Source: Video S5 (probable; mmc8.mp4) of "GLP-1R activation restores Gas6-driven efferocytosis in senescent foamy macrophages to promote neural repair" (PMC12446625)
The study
The authors use a mouse spinal cord contusion model and cultured mouse bone marrow-derived macrophages to ask how taking up myelin debris affects macrophages, and whether the GLP-1 receptor agonist exendin-4 alters this.

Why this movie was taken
It belongs to a set comparing how differently treated macrophages deal with apoptotic neurons. Primary mouse cortical neurons were made apoptotic with staurosporine and added to the macrophages. The file order suggests macrophages given myelin debris (1 mg/mL, 12 h) without exendin-4, but the file carries no treatment label; it could be another condition of the set, such as untreated control or exendin-4 plus debris. Imaging is label-free optical diffraction tomography: there are no fluorescent markers, and grey contrast comes from the optical properties of the cells. Single panel; clock from 00:00:00 to 01:20:00 (h:min:s), about 21 distinct images, so probably about 4 min apart. Scale bar 5 µm.

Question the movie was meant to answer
Do the macrophages contact and take up apoptotic cells during 80 min, and if so, when?

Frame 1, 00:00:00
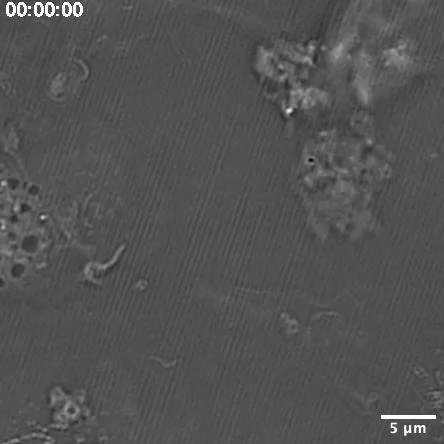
Macrophages clear dying cells by efferocytosis: receptors recognise "eat-me" signals such as exposed phosphatidylserine, actin drives a membrane cup around the corpse, and the resulting phagosome fuses with lysosomes for digestion. Myelin is a difficult meal because its cholesterol-rich lipid can overload lysosomes and lipid export, so the experiment asks whether macrophages facing apoptotic neurons still engage and engulf them. The treatment here, probably myelin debris alone, cannot be read from the image.

At the start, predator and prey appear to be separate. The cell cut off by the left edge is the likeliest macrophage: its cytoplasm holds round, low-index compartments up to about 1.5 µm across, most likely fluid-filled vacuoles or endosomes, since lipid droplets would normally raise the refractive index. Small high-index granules among them could be lipid or dense lysosomes. Across some 15–20 µm of open substrate, a ragged, granular body about 8 by 10 µm and a denser clump beside it are the candidate prey. They are looser than the compact, bright bodies about 4–5 µm across in companion movies of this set, so they may be fragments rather than whole apoptotic neurons, and without a marker their identity stays provisional. The hazy mass adjoining them lies out of focus and could be another cell, even a second macrophage already touching the clump. Neither a phagocytic cup nor an enclosed corpse can be recognised yet.

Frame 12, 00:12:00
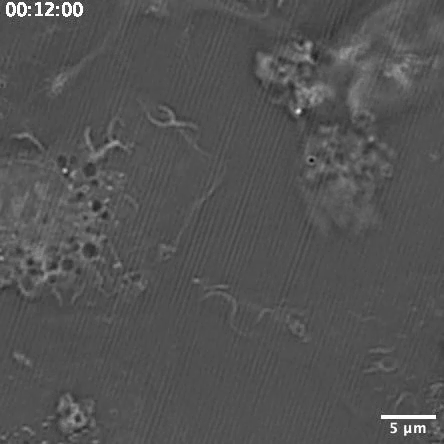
The left-hand cell is migrating toward the presumed corpses, and its activity strengthens its identification as a macrophage. Its vacuole-rich front advances about 6 µm in 12 min (roughly 0.5 µm/min), bringing a smoother central region, probably the nucleus, into view behind the vacuoles. Curved ridges ahead of the cell body change shape and position between images, as expected of membrane ruffles driven by Arp2/3-branched actin. At 8 min some curl around low-index spaces, resembling macropinocytic cups; closure is not resolved, but fluid uptake would fit the fluid-filled vacuoles.

By 12 min, fine ridges lie in a broad arc well ahead of the vacuoles, probably marking a thin lamella. The "open substrate" I described earlier may therefore be partly covered by this cell, leaving a gap nearer 7 µm. Dying cells can release attractants such as ATP, but random exploration would look the same here. The two presumed corpses stay in place, without visible engulfment; the hazy neighbour changes outline but remains out of focus.

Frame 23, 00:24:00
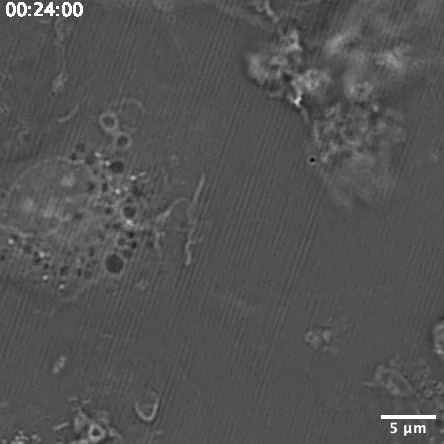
Between 20 and 24 min the presumed corpses, still until then, move for the first time. From 4 to 20 min even their internal texture stayed the same, while the macrophage rearranged its vacuoles and ruffles every 4 min. That stillness suggests inert material rather than another cell's active edge. The granular body now shifts about 2–3 µm toward the hazy mass and changes outline, while a small spot beside it stays put, so drift of the whole field is unlikely. The clump and hazy mass shift together by about 1 µm, as if attached, and the clump's dense granule stretches into a short strand toward the body. The hazy mass could be a second macrophage pulling its prey by actomyosin traction, but collapse of the corpses or passive detachment would also fit. No enclosing cup is visible.

The left-hand macrophage slows to about 0.2–0.3 µm/min, and its nucleus is now clear, with an envelope and dense, probable nucleoli. Its outer ruffles fold and re-form without a lasting advance, and the gap to the corpse is roughly 10 µm. By 24 min two rimmed rings about 1.6 µm wide lie near where a ridge curled at 20 min. They are probably new macropinosomes, strengthening the case for fluid uptake, though closure is still unresolved.

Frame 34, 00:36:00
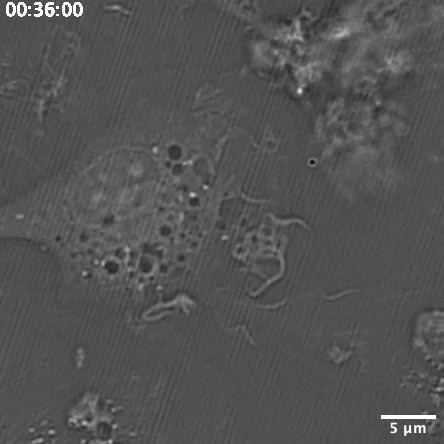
The left-hand macrophage resumes migration and polarises, so its earlier slowdown was only a pause. Its nucleus moves about 6 µm in 12 min, with roughly half of that in the last 4 min (about 0.75 µm/min), and vacuoles travel with it. Behind, the cell narrows to a tail with a smooth, concave edge, probably shaped by myosin II contraction between remaining adhesions.

At the front, isolated ruffles give way to larger, short-lived folded clusters, first on the flank away from the corpses at 32 min, then ahead of the nucleus at 36 min. The latter encloses several low-index spaces, consistent with macropinocytic cups in an actin-rich lamella, though no closure is caught.

Its clearest ruffles now lie about 4 µm from the nearer corpse, and fainter ridges approach the clump, but contact is not resolved. The granular body swings about 2 µm away from the macrophage by 32 min and partly back by 36 min. The clump and hazy mass rock together by about 1 µm over the same images, which supports a physical link between them. There is no sustained withdrawal, which weakens the idea of continuous pulling, and no engulfment is visible.

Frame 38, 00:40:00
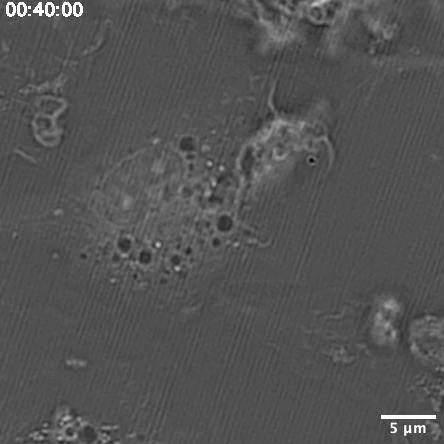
The standoff ends within one 4-min interval as everything facing the macrophage leaves together. The granular body, the clump and most of the hazy mass are gone from their places. What remains lies farther from the macrophage, where folds and low-index spaces come into focus, as in a living, ruffling cell, and another cell's thin process is uncovered. Fixed debris holds position, so the field has not drifted. Because the clump and hazy mass had already moved together, a neighbouring cell probably withdrew and carried the bodies with it, but detachment or capture of part of the material cannot be excluded.

At the same time the macrophage dismantles its previous front ruffles and raises a folded protrusion about 8 µm wide on the flank facing the corpses, with a long ridge on one side and a curved arm on the other. It reaches only the near margin of the granular body's former place, overlapping about a fifth of it. Its low-index spaces resemble the earlier ruffle cluster, so rapid Arp2/3-driven rebuilding is the simplest reading. Hazy, high-index material within it could be captured corpse, but neither the transfer nor a closed phagosome is visible. The nucleus follows by about 2 µm and the sharp tail edge fades, as expected if the rear is retracting, though a focus change could contribute.

A different body, about 3 by 5.5 µm and dense, appears in this interval beside a rounded granular cell, some 24 µm from where the clump had been. It may be a loose apoptotic fragment that drifted in.

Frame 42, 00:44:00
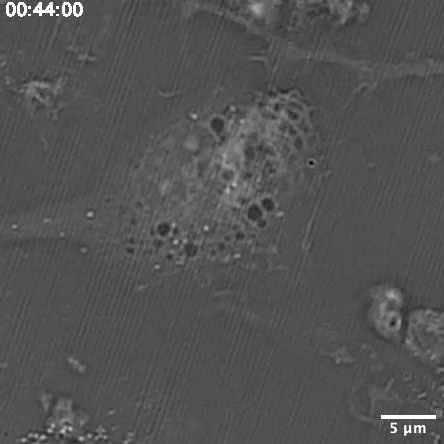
The macrophage moves its body into the space its new protrusion opened. The nucleus and vacuoles travel about 3–4 µm in 4 min (nearly 1 µm/min, the fastest so far), while a small fixed particle ahead stays put. The folded protrusion is now continuous with the cell body as a foam of low-index spaces, mostly under 1 µm. Some ruffles have probably sealed into macropinosomes, although folds viewed in section would look similar.

A smooth-edged tail with scattered granules still stretches far behind, so the fading I read as possible rear retraction was more likely a focus change. The front is probably outpacing release of rear adhesions.

No membrane-bounded, corpse-sized body is visible in the foam, which weakens the captured-corpse idea, though the dense haze beside the nucleus remains unexplained. The newly arrived body, now showing a small low-index cavity, stays beside its granular neighbour, roughly 10 µm from the macrophage's clearly visible cytoplasm. The macrophage moves away from the line to it, so chemotaxis toward that body is not evident.

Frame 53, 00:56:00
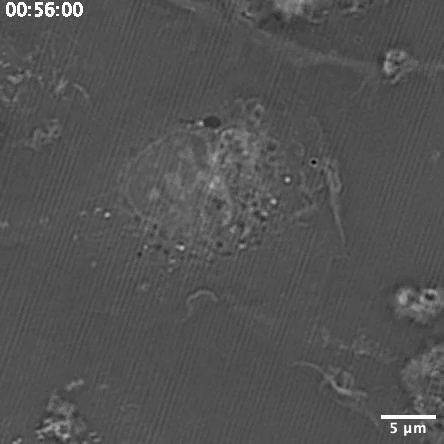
The macrophage stops migrating and switches from bulk folding to processing what it holds. After its fast advance, the nucleus stays within about 1 µm of its 44-min place. The foamy protrusion breaks down by 48 min, replaced by thin, constantly reshaped ridges up to several micrometres ahead, so actin still drives ruffling across a broad lamella.

Most of the large low-index vacuoles shrink or disappear by 52 min, leaving many small ones mixed with high-index granules; one persists beside the nucleus. In bone marrow-derived macrophages, macropinosomes lose ions and water, shrinking to about a fifth of their volume between 5 and 15 min after stimulation, and later acquire lysosomal proteins (PMC9203271). The same probably applies here, though a focus shift could hide some vacuoles.

At 52 min a wavy ridge between the macrophage and the cavity-bearing body appears to end in a faint thread at that body's margin, a possible first touch, but its owner is unclear and no cup follows. The body shifts about 2 µm after 48 min, then parts from its granular neighbour and tips by about a quarter turn by 56 min. That argues against a firm hold by that cell. A separate vesicular body, about 2–3 µm wide, appears beside another cell's thin process at 48 min and lies on it by 52–56 min; it is possibly an apoptotic fragment. A faint loop beside the central macrophage's nucleus is too indistinct to call a phagosome, and no uptake is visible.

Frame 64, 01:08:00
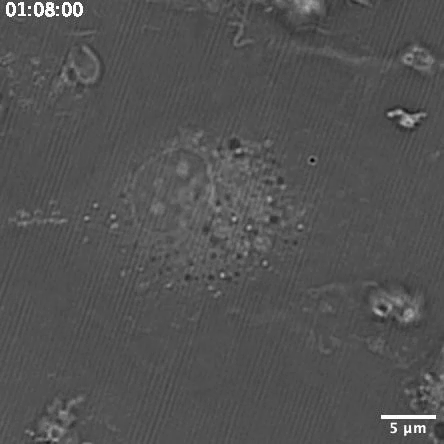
The cavity-bearing body makes its closest approach to the central macrophage so far, but nothing engulfs it. It comes about 2 µm closer and keeps tumbling, its low-index cavity swinging to the opposite side, while a fixed particle elsewhere stays put. At 64 min a long membrane ridge reaches its margin, and a ridge still lies beside it at 68 min. Actin-driven lamella may be touching and turning it, but a loosely attached body could also roll passively. The ridge could belong to the central macrophage or its neighbour.

The central macrophage drifts only 1–2 µm. Its ruffles are vigorous until 64 min, then largely subside around the cell body, possibly a temporary drop in actin protrusion. Behind it, granules that had been scattered along the tail gather into a compact row by 64–68 min, an early sign that the rear may be drawing in. A wedge-shaped low-index space about 2 µm across opens beside the nucleus at 60 min and is gone by 64 min, possibly a collapsing vacuole. Small vacuoles and granules spread through the cytoplasm, and the large vacuole shrinks, supporting endosome maturation. The faint loop beside the nucleus is gone, which argues against a stable phagosome. Another cell raises a looped, cup-like ruffle, so membrane folding continues elsewhere.

A strongly refractile, lobed body about 4 µm wide enters at 64 min and settles by 68 min, beyond the macrophage's visible ruffles. It could be another apoptotic fragment or debris.

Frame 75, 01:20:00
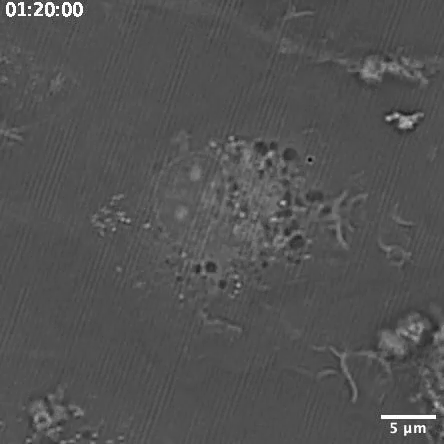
The macrophage releases its rear and resumes fluid uptake, but does not secure the cavity-bearing body. The tip of its granule-marked tail comes forward by about 8 µm while the nucleus advances about 2 µm, so the tail shortens by 5–6 µm and bunches into a compact cluster. The tip moves forward in each interval, at roughly 0.5–0.8 µm/min, which fits adhesion release with actomyosin contraction.

At 72 min the macrophage extends a folded ridge several micrometres toward the body, stopping between 1 and 2 µm short. By 76 min the ridge has gone and the body has moved 3–4 µm away, to lie against a granular neighbour. By 80 min branching ruffles on that neighbour's side reach the body's base. That neighbour may be drawing it in, though passive rolling remains possible, and no enclosing cup is resolved. Elsewhere, a second vesicular body with an attached loop joins the one on the thin process by 72 min, and the settled refractile body stays where it landed, untouched by any clear ruffle.

Folds at the macrophage's margin at 72 min give way to looped ruffles and a roughly 1.4 µm vacuole nearby at 76 min. More large vacuoles follow, so the earlier shrinkage was probably one phase of repeated macropinocytosis and maturation. The 80 min thus show active probing and possible brief contact, but no demonstrable efferocytosis; brief or out-of-focus uptake could have been missed.

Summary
A macrophage explores by extending actin-driven ruffles, then pulls its nucleus and rear forward; ruffles that close can also trap fluid. The central cell entered between 0 and 24 min carrying round, low-index vacuoles, slowed, then migrated again. At 40 min it raised a folded protrusion toward the place that the granular body, the first clump and most of the hazy mass had just left together, and its body followed at nearly 1 µm/min by 44 min. It then stalled: by 56 min most large vacuoles had gone and small vesicles and granules filled the cytoplasm, as expected of endosome maturation. Between 68 and 80 min its tail shortened by 5–6 µm, and large vacuoles and ruffles returned.

The candidate prey changed during the movie. The granular body and first clump were present until 36 min. A separate cavity-bearing body appeared at 40 min, about 24 µm from the first clump's former place, and tumbled between the macrophage and a granular neighbour until the end. A refractile fragment settled at 64–68 min and was not visibly approached.

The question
The movie answers this only partly. I saw no demonstrable uptake in 80 min: no frame shows a cup closing around a corpse or a persistent corpse-sized phagosome. The best evidence for contact is a ridge reaching the cavity-bearing body's margin at 52 min, faintly, and again at 64–68 min, but its owner was uncertain. By 76 min the body had moved away, and at 80 min it lay against another cell. The granular body disappeared between 36 and 40 min; the new protrusion covered only about a fifth of its former place, so withdrawal with the neighbour is likelier than capture, though neither is proven. In a companion movie a macrophage reaches a compact, bright body by 24 min and later carries it along; nothing comparable happens here. Corpse identity is unmarked, treatment is unlabelled, and out-of-focus or off-field uptake could be missed, so one sequence cannot show that myelin impairs efferocytosis.

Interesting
1. The granular body and first clump kept the same texture from 4 to 20 min, unlike the restless macrophage, then left together with the hazy mass between 36 and 40 min. They may be inert fragments held by a neighbouring cell that withdrew as the central cell arrived. Drosophila macrophages repel one another after collision (PMC4398973), but contact is not resolved here and the timing may be coincidence. Confidence is low to moderate. Membrane-labelled macrophages, a separate corpse dye and a wider field would test it.

2. Large vacuoles are present through 44 min, scarce at 56 min and abundant again at 80 min, and low-index spots fall from about 50 to under 30 between 44 and 56 min before partly recovering. This suggests bouts of macropinocytosis. Confidence is moderate, since focus could hide vacuoles. Pulsed fluorescent dextran, volumetric imaging and EIPA would test it. Because low-index vacuoles are unlikely to be lipid, BODIPY staining could also check whether this cell is lipid-loaded at all.

3. At 80 min a granule cluster lies about 4 µm behind the nucleus. The tip of this cluster came forward by about 8 µm over the last 12 min, which favours a contracting tail, since vesicles left on the substrate, such as migrasomes, would stay put. Confidence is moderate. Membrane dye and longer imaging would show whether it stays connected; myosin II inhibition would test whether contraction gathers it.

